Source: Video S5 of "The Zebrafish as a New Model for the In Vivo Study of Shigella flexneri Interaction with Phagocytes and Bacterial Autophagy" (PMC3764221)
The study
The authors inject the bacterium Shigella flexneri into zebrafish larvae and use live imaging to follow how bacteria and host phagocytes interact.

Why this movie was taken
It is a close view of phagocytes near the injection site in the caudal area of a living, anaesthetised 72 hpf mpeg1:G/U:mCherry larva. Macrophages express mCherry (red); wild-type Shigella express GFP (green). Neutrophils carry no label of their own in this line and are visible only through green bacteria or GFP they contain; the caption places a group of them at bottom right. A sublethal dose was injected into the blood and the adjacent mesenchyme. The white arrow marks one macrophage containing bacteria. Single panel, rostral to bottom right, dorsal to top right. Each frame is a confocal maximum projection of 6 planes 2 µm apart, about 2 min 12 s between frames. The printed clock runs from 0 to about 2 h 12 min; zero is 20 min after injection. Scale bar 10 µm.

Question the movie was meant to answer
What happens over time to the arrowed macrophage, and to the green signal in it and in neighbouring phagocytes?

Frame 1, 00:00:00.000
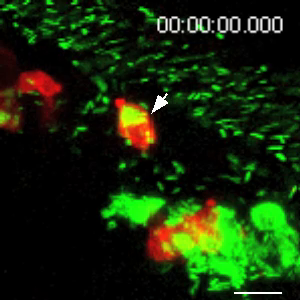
Two kinds of professional phagocyte are clearing Shigella from the tail of a living larva. Macrophages express mCherry; neutrophils are unlabelled and reveal themselves only by the GFP bacteria they hold. Normally a phagocyte engulfs a bacterium into a phagosome, which acidifies and fuses with lysosomes to kill and digest it. In mammalian cells, Shigella uses its type III secretion system to break out of this vacuole into the cytosol and can kill macrophages. The movie therefore tests which side wins: GFP can fade as bacteria are digested, or persist while the host cell loses its mCherry and dies.

At 20 min after injection, uptake is already well advanced. The arrowed macrophage is compact, about 10 µm long, with a dense GFP mass filling much of one half and smaller bacterial signals near its opposite edge, so it probably holds many bacteria; the projection cannot prove that every one is inside. Its strong mCherry suggests an intact membrane. Many single rods remain free, often aligned, perhaps along tissue fibres. In the rostral group, GFP is packed into rounded and irregular masses without mCherry, consistent with heavily loaded neutrophils, alongside mCherry-positive macrophage material. Another macrophage, caudal to the arrowed one, carries little GFP.

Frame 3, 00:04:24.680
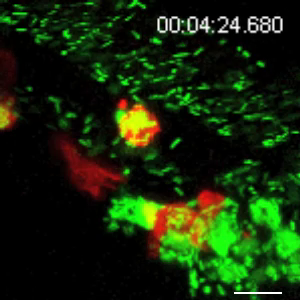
The arrowed macrophage has rounded up, and GFP now overlaps most of its body instead of one half. Bacterial growth is too slow to explain this in four minutes; the bacterial compartments have probably been rearranged, the cell has turned, or it has taken up more rods. A GFP-positive body without clear mCherry now sits against its caudal side, perhaps bacteria being captured or a piece of a loaded neighbour. Rounding can mean a phagocyte has pulled in its protrusions or is in early distress, but its strong mCherry argues against membrane rupture so far.

The lightly loaded caudal macrophage has probably crawled about 20 µm toward the rostral group: an mCherry-positive cell stretches out along that route, then retracts its rear and spreads a fan-like front. Its dimmer mCherry fits thinning or a depth change. In the group, macrophages shift against GFP-laden cells, and one rounded GFP-filled cell develops a darker centre. Free rods remain abundant, so clearance is far from complete.

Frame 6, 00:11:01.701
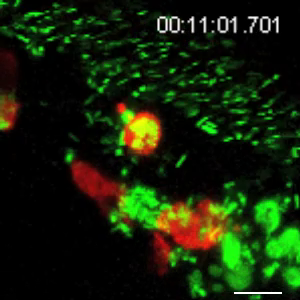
The arrowed macrophage is containing its bacterial load rather than hunting. It has become a smooth sphere, with mCherry forming a nearly continuous rim around lumpy GFP, which strengthens the case that most of these rods are internalised. Its mCherry stays strong, so the membrane probably still holds. The GFP body on its caudal side has stayed attached, tipped by an mCherry bead; it is probably a retained protrusion or shed fragment rather than a passing neighbour.

The migrating macrophage has reached the group: its front overlaps a GFP-packed, probable neutrophil while its rear shortens. It may be sampling or taking up bacteria, but overlap alone does not show engulfment. Within the group, macrophage material spreads ventrally where a GFP mass lay, and a slender mCherry process becomes distinct. The most rostral GFP-laden bodies look smoother, some with dimmer, even GFP, perhaps released from digested rods. Free rods remain plentiful dorsally.

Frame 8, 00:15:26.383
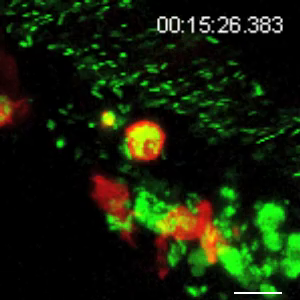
The arrowed macrophage is holding its catch, neither clearing it nor visibly failing. It remains a sphere with a strong, closed mCherry rim, while its bright GFP merges around one GFP-poor pocket with a small spot of signal inside. That pocket could be the nucleus with a bacterium above or below it, or a vacuole; merging GFP could mean tightly packed rods or GFP leaking from damaged ones.

The body on its caudal side has come apart: the mCherry bead separates first, then a compact body about 3 µm wide, carrying both labels, lies clear of the cell. This favours a shed, bacteria-laden fragment over a retained protrusion, although a thin tether could be missed.

The migrating macrophage draws in its rear and now overlaps a small rod cluster ventral to the probable neutrophil, losing most of its overlap with that cell. It is probably sampling these rods. Within the group, another macrophage stretches rostrally against a GFP-packed cell.

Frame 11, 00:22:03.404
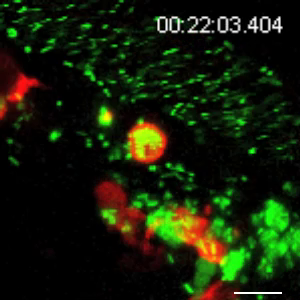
The arrowed macrophage is stalled: its strong mCherry rim stays closed, its GFP remains bright, and the GFP-poor pocket persists in place, so neither bulk digestion nor membrane rupture is visible. A persistent pocket fits a nucleus or a stable vacuole. Nearby, the mCherry part of the shed body changes sides around its GFP part, as if the fragment were turning freely, which supports detachment.

Other macrophages remain motile. The migrating one rounds its rear and sends dim mCherry toward the group, while the rod cluster it overlaps resolves into compact clumps along its body, probably taken up. Within the group, a macrophage withdraws its dorsal protrusion, leaving a small bead, and broadens rostrally; distinct GFP streaks there suggest intact, internalised rods. More mCherry-positive material appears at the ventral and caudal margins, probably arriving or extending macrophages.

The rostral GFP bodies turn lumpier, weakening my earlier suggestion of digestion there. One evenly dim GFP body elongates, perhaps a living neutrophil containing released GFP.

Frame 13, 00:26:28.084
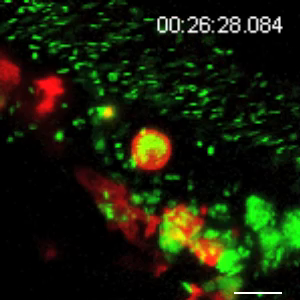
Phagocytes around the arrowed macrophage are still recruiting and repositioning, and the arrowed cell itself creeps almost 2 µm toward the group without losing its round shape, while its shed fragment and other nearby landmarks barely shift. Slow creeping suggests a living cell, although tissue could also push it. Its closed, strong mCherry rim argues against rupture. Its GFP now forms a bright cap as the GFP-poor pocket broadens toward the ventral rim. The bacteria-filled compartments have probably shifted, or the sphere has turned; without clear overall dimming, this is not evidence of digestion.

Caudally, a bright macrophage with little GFP draws back, then a two-lobed one appears several micrometres closer, probably the same cell advancing or rising into the imaged depth. The migrating macrophage extends a tapered caudal end while its front stays at the group, and the rod clumps still overlap its body.

The group macrophage compacts over the GFP-packed neighbour; increased overlap could be engulfment or crawling. The evenly dim GFP body slides rostrally as a unit, fitting a motile neutrophil. The rostral bodies look smoother again, so their texture is a poor guide to digestion.

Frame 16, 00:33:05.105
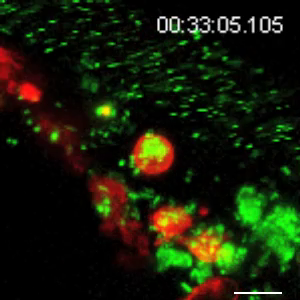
The arrowed macrophage is segregating its bacteria to one side. Its GFP gathers into a smaller, still bright cap toward the dorsal-caudal side, while mCherry-rich, GFP-poor cytoplasm fills the opposite half. The change is gradual, so bacteria-laden compartments are probably clustering or fusing, although slow turning or some loss of GFP could contribute. The closed rim still argues against rupture.

In the group, the macrophage that had covered the GFP-packed neighbour rounds up and separates from most of it, leaving the mass ventrally. This favours crawling over whole-cell engulfment, but the GFP puncta it keeps are probably ingested rods. A second macrophage rounds up with granular GFP, and another spreads in from the rostral-ventral margin, where the evenly dim GFP body is no longer distinct; whether that body moved or was covered is unclear.

The migrating macrophage pulls its tapered rear in by about 6 µm, yet the rod clumps it overlaps shift by only about 1 µm. The cell therefore seems to slide across them rather than carry them, which weakens the case for uptake. The bright caudal macrophage withdraws, advances with a fan-like front, then retracts again: probing rather than steady recruitment.

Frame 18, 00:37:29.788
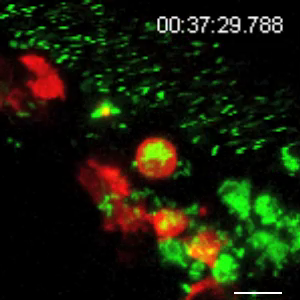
The arrowed macrophage remains a sealed sphere while the phagocytes around it keep moving. Its mCherry stays strong, and its bright GFP cap stays opposite a GFP-poor half, so the segregation is stable, with no sign yet of rupture or bulk digestion. The detached fragment keeps its mCherry core but gains pointed GFP arms. Intact rods are probably splaying out or sticking to it, which argues against rapid killing there.

Between the caudal and migrating macrophages, a dim process brightens into a long mCherry strand, then shortens rostrally into a dense body beside the rod-carrying cell. This is probably a macrophage rising into the imaged depth and pulling in its rear. Several rods along its path vanish, through uptake or displacement.

Rostrally, the large GFP mass resolves into separate bodies that shift independently, and a crescent-shaped GFP body with a dark centre enters from the margin. Both fit motile, living neutrophils. In the group, the granular macrophage stretches against a GFP-filled cell, then largely withdraws as that cell rounds up: contact without whole-cell engulfment.

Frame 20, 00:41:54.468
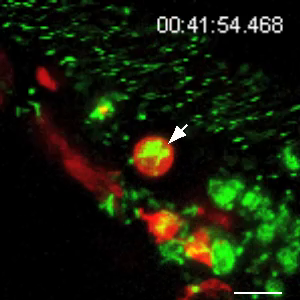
The arrowed macrophage remains sealed and stationary while its neighbours reshape. Its mCherry rim stays strong and closed; the bright GFP cap sends a spur into the GFP-poor half, a small rearrangement of bacterial compartments or a slight turn, not detectable digestion. The shed fragment redraws its GFP outline around a persistent mCherry core, so its bacteria-laden material remains movable.

The macrophage beside the rod clumps stretches caudally into a strand over 20 µm long and withdraws from the group. The clumps stay near its rostral tip, now mostly outside its mCherry, so my earlier reading of uptake is doubtful: they may be merely attached, or held by an unlabelled cell. Farther caudally, the bright macrophage shrinks to a small oval, probably leaving the imaged depth.

In the group, one GFP-filled probable neutrophil enlarges into an oval pressed against, but distinct from, the granular macrophage. It is probably flattening or turning. A dim mCherry process appears dorsal to this pair, and the rostral GFP cells keep changing shape without consistent fading.

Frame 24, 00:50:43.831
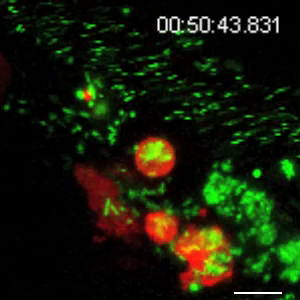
Macrophages are converging on GFP-packed probable neutrophils in the group. The dim mCherry process dorsal to them brightens, moves ventrally and merges over one GFP-filled cell, while mCherry spreads from adjoining macrophages over a second, rod-rich mass ventrally. Both masses end up largely surrounded by mCherry. This is the strongest hint so far of macrophages engulfing infected neutrophils or their remains, although cells stacked in the projection could look the same.

The group macrophage closest to the arrowed cell draws in its caudal protrusion within minutes and becomes a smooth sphere with granular GFP, a state like the arrowed cell's. The arrowed macrophage itself is unchanged: sealed, strongly mCherry-positive, its GFP cap still bright.

The elongated macrophage shortens and broadens over the sharply rod-shaped bacteria at its rostral end, but these keep nearly the same place as the cell sweeps over them. They are more likely anchored in the tissue than carried inside it. The shed fragment, still for over half an hour, moves about 4 µm caudally in the last two minutes with rods clustered around its mCherry core. An unlabelled phagocyte, perhaps a neutrophil, may be carrying it off.

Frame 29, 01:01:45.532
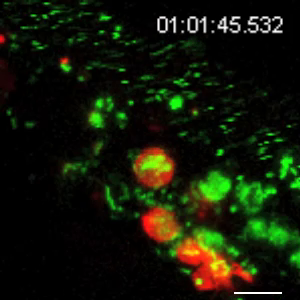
The arrowed macrophage still holds its bacteria while phagocytes around it change places. It keeps a closed mCherry rim and a bright GFP cap of nearly the same extent, and creeps about 2 µm farther toward the group. Faint granules in its GFP-poor half are too slight a change to suggest failing integrity.

The macrophage overlapping the rods loses almost all visible mCherry in the last two minutes, leaving the rods, now rearranged, near its former position. It may have lysed or left the imaged depth; it was thin, dim and extending processes just before, so leaving is at least as likely.

In the group, the dorsal GFP-filled cell slides clear of mCherry, so my earlier hint of its engulfment was probably wrong. The ventral GFP mass condenses into a ring within mCherry, still consistent with uptake.

Rostral probable neutrophils separate and round up, one becoming smoother. Caudally, the shed fragment disappears from its place by 00:53, and a similar mCherry core with attached GFP appears about 8 µm farther caudally by 00:55, fitting transport by an unlabelled cell. Free rods there gather into growing GFP clusters, probably inside unlabelled neutrophils.

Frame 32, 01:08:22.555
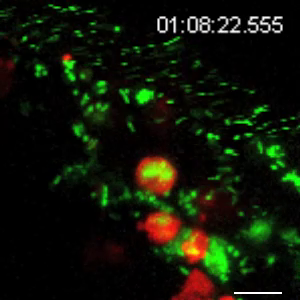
A heavily loaded probable neutrophil dorsal in the group breaks up or leaves the imaged depth. Its compact GFP mass spreads within about two minutes into a larger, dimmer field of distinct rods, then nearly disappears. Lysis could release rods this way, but only a few remain and a neighbouring GFP-filled cell fades alongside it, so flattening and moving out of depth is at least as likely. The visible rods argue against complete digestion beforehand.

The arrowed macrophage keeps its strong, closed mCherry rim and its bright GFP cap, so it remains sealed. The second spherical macrophage turns angular and extends a short caudal process, so rounding need not mean death. A faint mCherry body emerges about 9 µm ventral to where the rod-covering macrophage vanished; it may be that cell, moved deeper rather than lysed.

Ventrally, macrophages withdraw toward the rostral-ventral margin; the GFP ring disappears from view, leaving its uptake unresolved. A GFP-filled cell elongates beside the compact macrophage that stays. Dorsal to the arrowed cell, a GFP body travels about 7 µm caudally, fitting a motile neutrophil.

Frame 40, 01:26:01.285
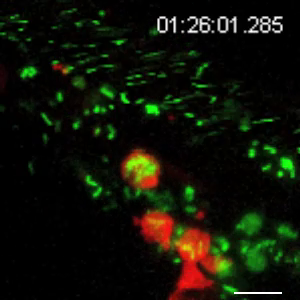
A heavily loaded probable neutrophil beside the group comes apart or flattens, and macrophages then move in on what remains. Its dense GFP mass is still compact two minutes into the interval, but within about four more it loosens into a dim haze with splayed, distinct rods. The haze suggests GFP released from damaged bacteria, while the rods suggest incomplete killing. A macrophage arrives from the rostral margin past an evenly GFP-filled sphere and overlaps the remains within minutes. An mCherry process now reaches a GFP body there, fitting scavenging, though engulfment is unproven. The sphere persists and a second dim one appears, so these cells probably retain diffuse GFP without bursting.

The arrowed macrophage reverses course after about 01:15 and creeps almost 3 µm caudally. Its GFP spreads as a coarse network through most of it without clearly increasing, and strong mCherry collects in a small rostral-ventral patch, now at its trailing side. A polarising, moving cell or redistributed bacteria could produce this; rupture is not visible. The second spherical macrophage briefly abuts its compact neighbour, then separates. Its brightly GFP-positive area has fallen by more than half over this interval while the arrowed cell's has not, so it is probably digesting its rods.

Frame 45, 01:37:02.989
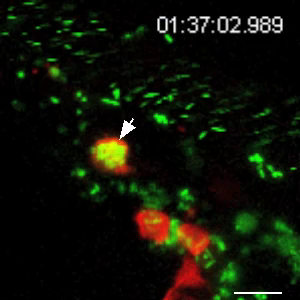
The arrowed macrophage is probably still alive: it shifts about 7 µm caudally, mostly within four minutes, while the group's macrophages barely change position. Its mCherry-rich rostral patch draws out into a short, pointed tail behind it, like the trailing rear of a crawling cell, although passive displacement by tissue could look similar. It also becomes more compact, from about 8.0 to 7.4 µm across, as its mCherry brightens, so its contents are probably concentrated rather than leaking. This compaction, with spreading or turning of the bacterial compartments, helps explain why GFP now fills most of the cell within a thinner rim. Some bacterial growth is possible, and there is no sign of net clearance.

In the group, the macrophage process touching a GFP body withdraws, so that contact did not become whole-cell engulfment. The two rounded macrophages press together, then part, leaving GFP-positive material between them. Nearby, a GFP-filled probable neutrophil briefly shows distinct peripheral rods, then shrinks from view. One evenly GFP-filled sphere persists; the other becomes indistinct, through movement or loss of GFP.

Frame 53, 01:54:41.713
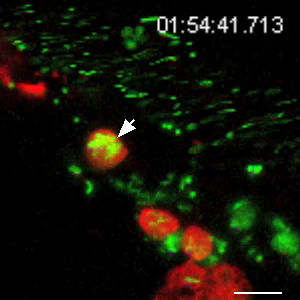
The arrowed macrophage swells, a possible early sign that its membrane is failing. It widens from about 7.4 to 8.1 µm while its mCherry becomes more dilute, whereas the rounded macrophage beside it keeps its size. In cultured mouse macrophages, pyroptotic cells swell once membrane pores form, before they lyse [PMC5682879]; here, re-spreading after its contraction or a depth change could look the same, and mCherry is still retained. At about 01:50 its pointed tail swings toward the dorsal side and then blunts, just as GFP gathers back into a lumpy dorsal-caudal cap opposite mCherry-filled cytoplasm. The joint shift suggests that the cell turned, though its bacterial compartments may have reclustered.

Ventral to the group, a macrophage spreads from a narrow process into a broad, dimmer, mottled body, mostly after 01:45. Its mCherry-poor pockets may be vacuoles. Rods appear at its dorsal edge, then one overlaps its body, suggesting uptake.

Two GFP-filled probable neutrophils meet rostrally, overlap for several minutes, and leave one visible round cell, larger and lumpier than the original sphere. Engulfment of one by the other is possible, but one leaving the imaged depth explains it equally well. Caudally, a bright macrophage enters late and extends toward the arrowed cell.

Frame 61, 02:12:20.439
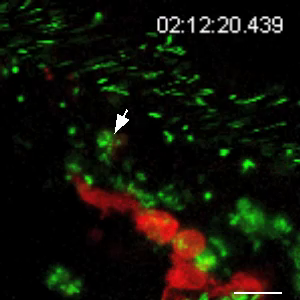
The arrowed macrophage has probably lysed. Within about two minutes of 01:54 it loses about three quarters of its mCherry while its GFP mass stays in place and dims by less than a fifth. A depth change should dim both labels, and neighbouring macrophages stay bright, so soluble mCherry most likely leaked through a failed membrane after the swelling. In human macrophages, S. flexneri escapes its vacuole and causes pyroptosis [PMC6918081]; the pathway here is unknown. Its sealed sphere was only temporary containment.

A curved, GFP-containing, mCherry-negative cell, probably a neutrophil, lies just dorsal at 01:57 and is no longer separate at 01:59, when distinct rods splay apart. From 02:01 rods and haze surround rounded dark areas, and GFP-positive area falls by nearly three quarters by 02:08. Neutrophil scavenging with digestion fits best, as known for neutrophils taking up debris of failed macrophages in infected larvae [PMC5507465], but dispersal or removal could contribute. By 02:12 a small GFP cluster sits beside faint mCherry.

The caudal macrophage crawls past ventrally and stretches to meet the group rather than covering the remains. One rod it overlaps stays behind in place, arguing against uptake. Another GFP-loaded, mCherry-negative cell appears farther ventrally from 02:01.

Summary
Macrophages and neutrophils share the clearance of Shigella, but in this tissue engulfing bacteria does not ensure killing them. At 00:00, 20 min after injection, the arrowed macrophage already holds a dense GFP load. It rounds by 00:04, becomes a smooth sphere by 00:11 and sheds a fragment carrying both labels at about 00:15. It creeps about 8 µm toward the rostral group by 00:37, and its bacteria gather in a cap from 00:33. After about 01:15 it turns back; by 01:37 it has moved caudally, contracted from about 8.0 to 7.4 µm (01:26 to 01:37) and filled with GFP. It then swells to about 8.1 µm by 01:54 as its GFP forms a cap again. Just after 01:54 it loses about three quarters of its mCherry within two minutes, probably through lysis. A GFP-containing probable neutrophil lies beside it at 01:57, rods splay out by 01:59, and little remains at 02:12.

Meanwhile, other macrophages crawl, probe and repeatedly touch GFP-filled probable neutrophils without clear whole-cell engulfment. Those neutrophils move, round up and sometimes come apart or leave the imaged depth. GFP-bearing cells become fewer and less massive overall, and free rods thin out, but aligned rods persist dorsally to the end.

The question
The movie answers partly. For the arrowed macrophage the outcome is fairly clear: it stays mostly rounded and GFP-laden for nearly two hours, then probably dies. mCherry vanishes first while GFP stays in place, and distinct rods appear by 01:59, so it did not destroy its whole load. GFP in the remains then falls by nearly three quarters by 02:08, best explained by a neutrophil scavenging them, although neutrophils are unlabelled here and no death marker confirms lysis.

Its neighbours fare differently. The closest rounded macrophage keeps its mCherry while its brightly GFP-positive area falls by over 80% (00:48 to 01:24), probably through digestion; bleaching alone cannot explain this, because the arrowed cell's bright GFP shows no such fall over the same time. GFP in the rostral group falls from large, dense masses (00:00) to smaller, separate bodies (01:08, 02:12), consistent with neutrophils digesting bacteria. Migration, cell breakdown and focal depth could contribute.

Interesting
1. Two other macrophages round up with less GFP, yet keep strong mCherry at 02:12. Survival may depend on bacterial load or on early digestion. Confidence is low, with so few cells. Count bacteria per macrophage, add a membrane-integrity dye, and compare type III secretion mutants.

2. The arrowed macrophage contracts, then swells by about a tenth in width before losing mCherry, while a neighbour keeps its size. In cultured mouse macrophages, swelling accompanies pore formation before pyroptotic lysis [PMC5682879]. Confidence is moderate that its size changes and low for the cause. Image finer z-stacks with a membrane label, a membrane-integrity dye and an inflammasome reporter, and test larvae lacking gasdermin function.

3. The fragment shed at about 00:15 stays put until about 00:48, then moves caudally with rods around its mCherry core. An unlabelled phagocyte may collect such fragments, so bacteria could pass between cells. Confidence is moderate for shedding and low for transfer. Label macrophage membranes and neutrophils together, and follow fragments in three dimensions.

